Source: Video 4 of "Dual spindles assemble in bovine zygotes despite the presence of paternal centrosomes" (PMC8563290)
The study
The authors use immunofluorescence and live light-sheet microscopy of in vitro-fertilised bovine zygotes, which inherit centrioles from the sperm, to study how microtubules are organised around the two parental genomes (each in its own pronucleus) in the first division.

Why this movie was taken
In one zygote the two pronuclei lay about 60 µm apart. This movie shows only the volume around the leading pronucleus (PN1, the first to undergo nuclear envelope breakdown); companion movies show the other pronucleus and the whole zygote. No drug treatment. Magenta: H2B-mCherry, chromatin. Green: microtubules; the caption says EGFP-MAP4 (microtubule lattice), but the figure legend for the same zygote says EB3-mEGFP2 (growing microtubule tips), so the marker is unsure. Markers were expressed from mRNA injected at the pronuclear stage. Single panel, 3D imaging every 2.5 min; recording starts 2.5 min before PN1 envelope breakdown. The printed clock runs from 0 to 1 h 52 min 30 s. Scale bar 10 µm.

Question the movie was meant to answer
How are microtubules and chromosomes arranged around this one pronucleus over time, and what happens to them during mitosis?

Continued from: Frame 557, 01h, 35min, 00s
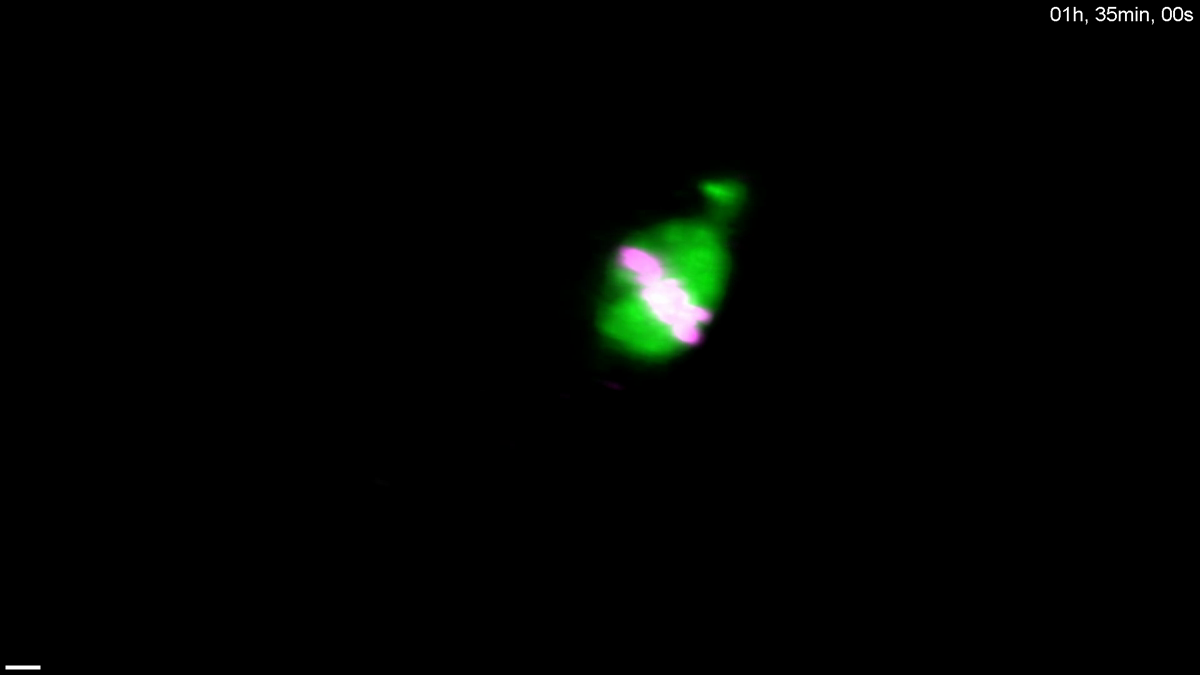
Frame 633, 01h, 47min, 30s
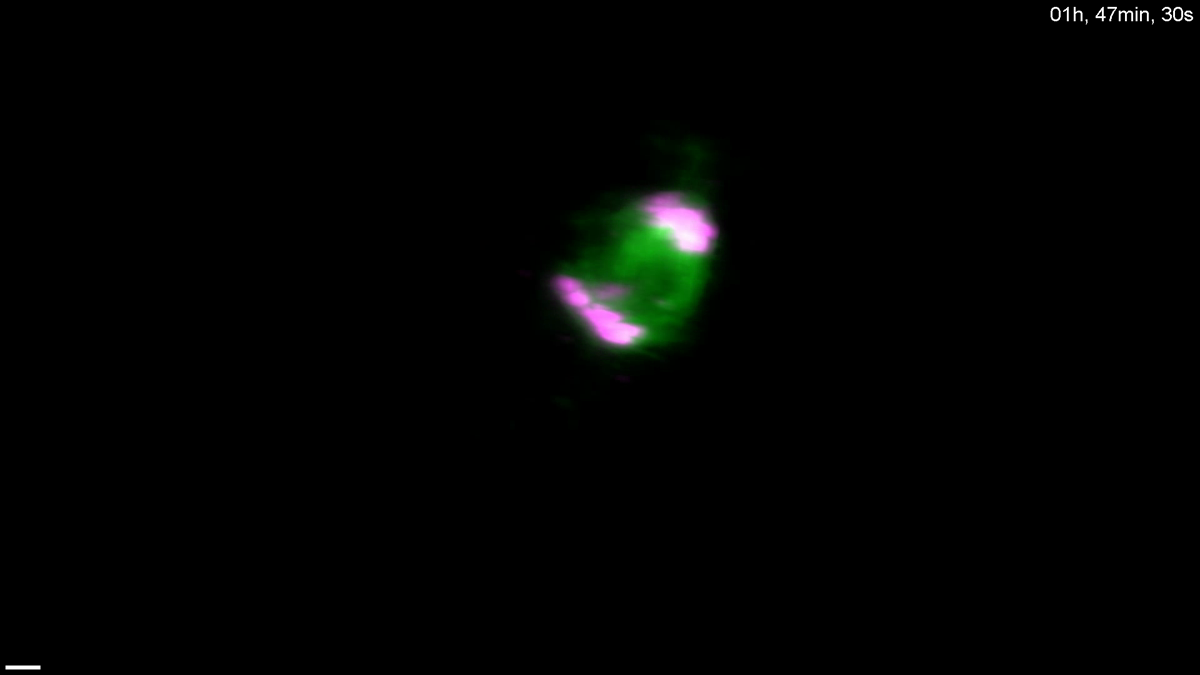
PN1 has passed the checkpoint and entered anaphase, its cohesin presumably cleaved by APC/C-activated separase. The chromosome band loosens by 1 h 40 min, though a slight tilt could contribute. By 1 h 42.5 min two chromosome sets lie about 18–20 µm apart, and by 1 h 47.5 min about 34 µm, roughly 3 µm/min by the printed bar, which may be about twice the true rate. The spindle body lengthens little, so most movement is probably anaphase A, as kinetochore microtubules shorten.

The set opposite the aster reaches its end of the spindle too, so a visible centrosome is not needed there. That set stays a long, flat line, while the aster-side set is more compact, consistent with one broad pole and one better-gathered pole. Faint chromatin trailing inside the opposite set could be lagging chromatids or its out-of-plane rim.

The aster dims and loses its sharp focus at 1 h 42.5 min, shows again as a small, faint spot at 1 h 45 min, and is only a haze by 1 h 47.5 min. Spindle signal falls too, leaving curved midzone microtubules. Falling Cdk1 activity probably drives this, though marker release or bleaching could contribute. The apparatus also moves about 10 µm, reversing its metaphase drift: the whole-zygote recording shows PN1 leaving the nearby cell surface, as expected if astral pulling weakens.

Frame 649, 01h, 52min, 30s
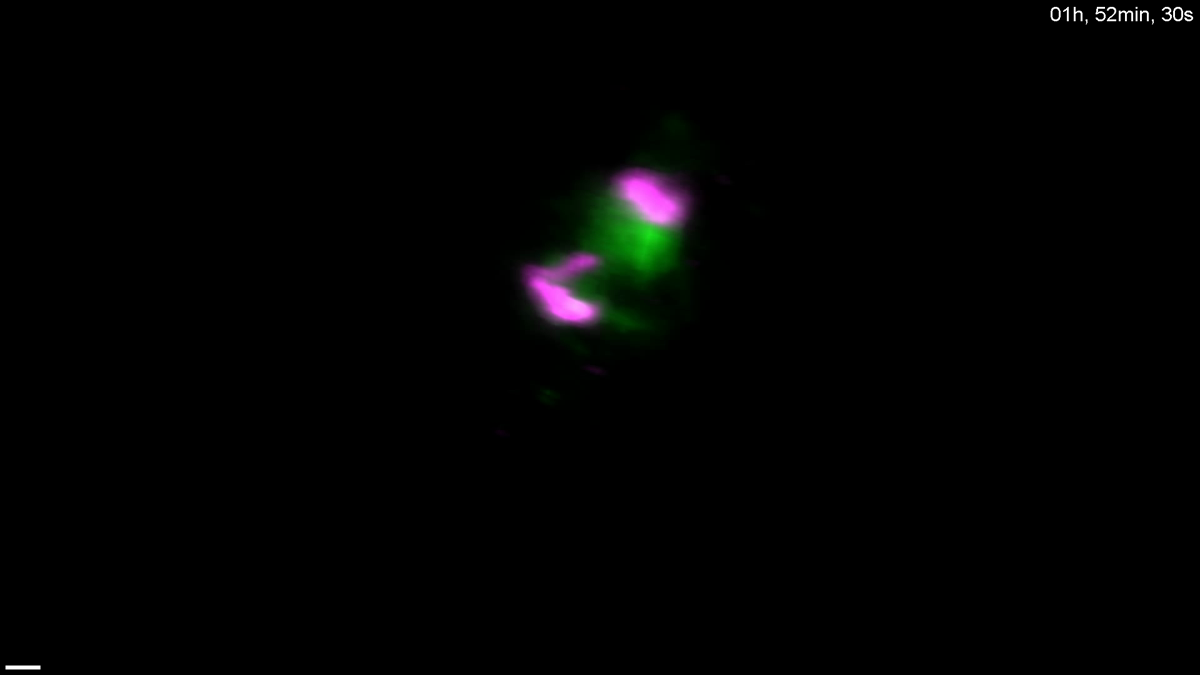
PN1 has finished most of its chromosome separation and is in late anaphase, perhaps entering telophase. The sets move only from about 34 to 38 µm apart, under 1 µm/min, so poleward movement has nearly ended and residual midzone sliding may account for the rest. Both sets become smoother and more compact, with less microtubule signal over them, consistent with kinetochore-fibre disassembly. The whole apparatus moves about another 12 µm the same way, which the whole-zygote recording shows to be inward from the nearby cell surface; lost astral pulling or cytoplasmic flow could explain it.

Microtubules clear mostly from the half opposite the aster, remaining densest just inside the aster-side set, so the surviving midzone is off-centre. The faint chromatin noted earlier is now a clear arm, about 18 µm long, joined to one edge of the opposite set. It could be lagging chromatids or a folded rim; it does not bridge the sets.

PN1's spindle thus separated two chromosome sets with one evident centrosome. A faint, intermittent spot beyond the opposite set is weak evidence for another. Envelope reformation and cytokinesis are not shown.

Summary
PN1 built a working bipolar spindle from one evident centrosomal aster, probably helped by microtubules made around its own chromosomes. At 0 min condensed chromosomes lay beside a single compact aster. After envelope breakdown (about 2.5 min), microtubules entered from that side, but by 15–17.5 min they surrounded the chromosomes and reached their far edge. By 32.5 min both sides were dense, and by 35 min the chromosomes formed a metaphase plate. Both half-spindles then thickened into a barrel by 1 h 7.5 min, with a broad far end and no bright focus. Chromosome-driven nucleation and motor-based sorting probably sustained it, though neither was tested. The spindle meanwhile drifted toward its aster side inside a still cell. From about 1 h 10 min the aster moved outward, to about 38 µm from the plate, tethered by a narrow neck. The rotating view at 1 h 35 min confirmed one plate and an asymmetric spindle. Chromosomes loosened at 1 h 40 min and anaphase was clear by 1 h 42.5 min. The two sets were about 34 µm apart by 1 h 47.5 min and 38 µm by 1 h 52.5 min, as spindle microtubules thinned to an off-centre midzone. These lengths use the printed bar; the whole-zygote recording of the same embryo makes PN1 about half as large, so true lengths are probably about half.

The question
The movie answers the arrangement question clearly and the mechanism only partly. PN1's microtubules begin as one aster on one side (0 min), become a two-sided array with aligned chromosomes (by 35 min) and form a full barrel with one visible focus (1 h 7.5 min). The 1 h 35 min rotation shows that the displaced aster and the broad opposite end are not products of one viewpoint. The frames from 1 h 42.5 to 1 h 52.5 min show two chromosome sets separating. The companion recordings show one aster beside the other pronucleus too, on its outer side, so the two centrosomes probably serve one genome each. The movie does not prove that PN1's far pole lacks a centrosome, because centrioles are unmarked and a faint, intermittent spot appears there late. It cannot show accurate chromosome partitioning. In the whole-zygote recording both PN1 chromosome sets end up in the same daughter cell, consistent with the segregation of whole parental genomes to separate blastomeres reported in other bovine zygotes (PMC9528162).

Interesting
1. The aster moves away from the spindle body from about 1 h 10 min, yet the plate stays aligned. The centrosome may be only loosely coupled to this pole and pulled by cytoplasmic or cortical dynein. In another zygote, with adjoining pronuclei, both asters also sit apart from a rounded spindle, so this is not peculiar to separated pronuclei. The displacement is certain, the cause is not. Laser-cutting the neck, or partly inhibiting dynein or NuMA, would test it.

2. A chromatin arm about 18 µm long trails from the set opposite the aster at 1 h 52.5 min. It could be lagging chromatids, perhaps from faulty attachments at the weakly covered plate rim, or merely a folded rim. In the whole-zygote recording, from about 2 h 12 min, that set forms a nucleus with several small chromatin bodies beside it, whereas the aster-side set forms one large nucleus. This favours lagging chromatin, but the arm was not followed into those bodies. Kinetochore labelling, chromosome tracking and daughter-cell sequencing would settle it.

3. PN1 begins anaphase about 97 min after envelope breakdown, compared with about 70 and 80 min in the two zygotes with adjoining pronuclei. The second pronucleus here breaks down about 17 min after PN1 but starts anaphase within about 5 min of it. Perhaps both genomes wait for one checkpoint signal in shared cytoplasm. Alternatively, poor centrosome support could prolong PN1's mitosis, since loss of centrosomes causes a checkpoint-dependent delay in other mammalian cells (PMC11296703). Three zygotes are too few to decide. Mad1 or Mad2 imaging at both genomes, and Mps1 inhibition, would test it.

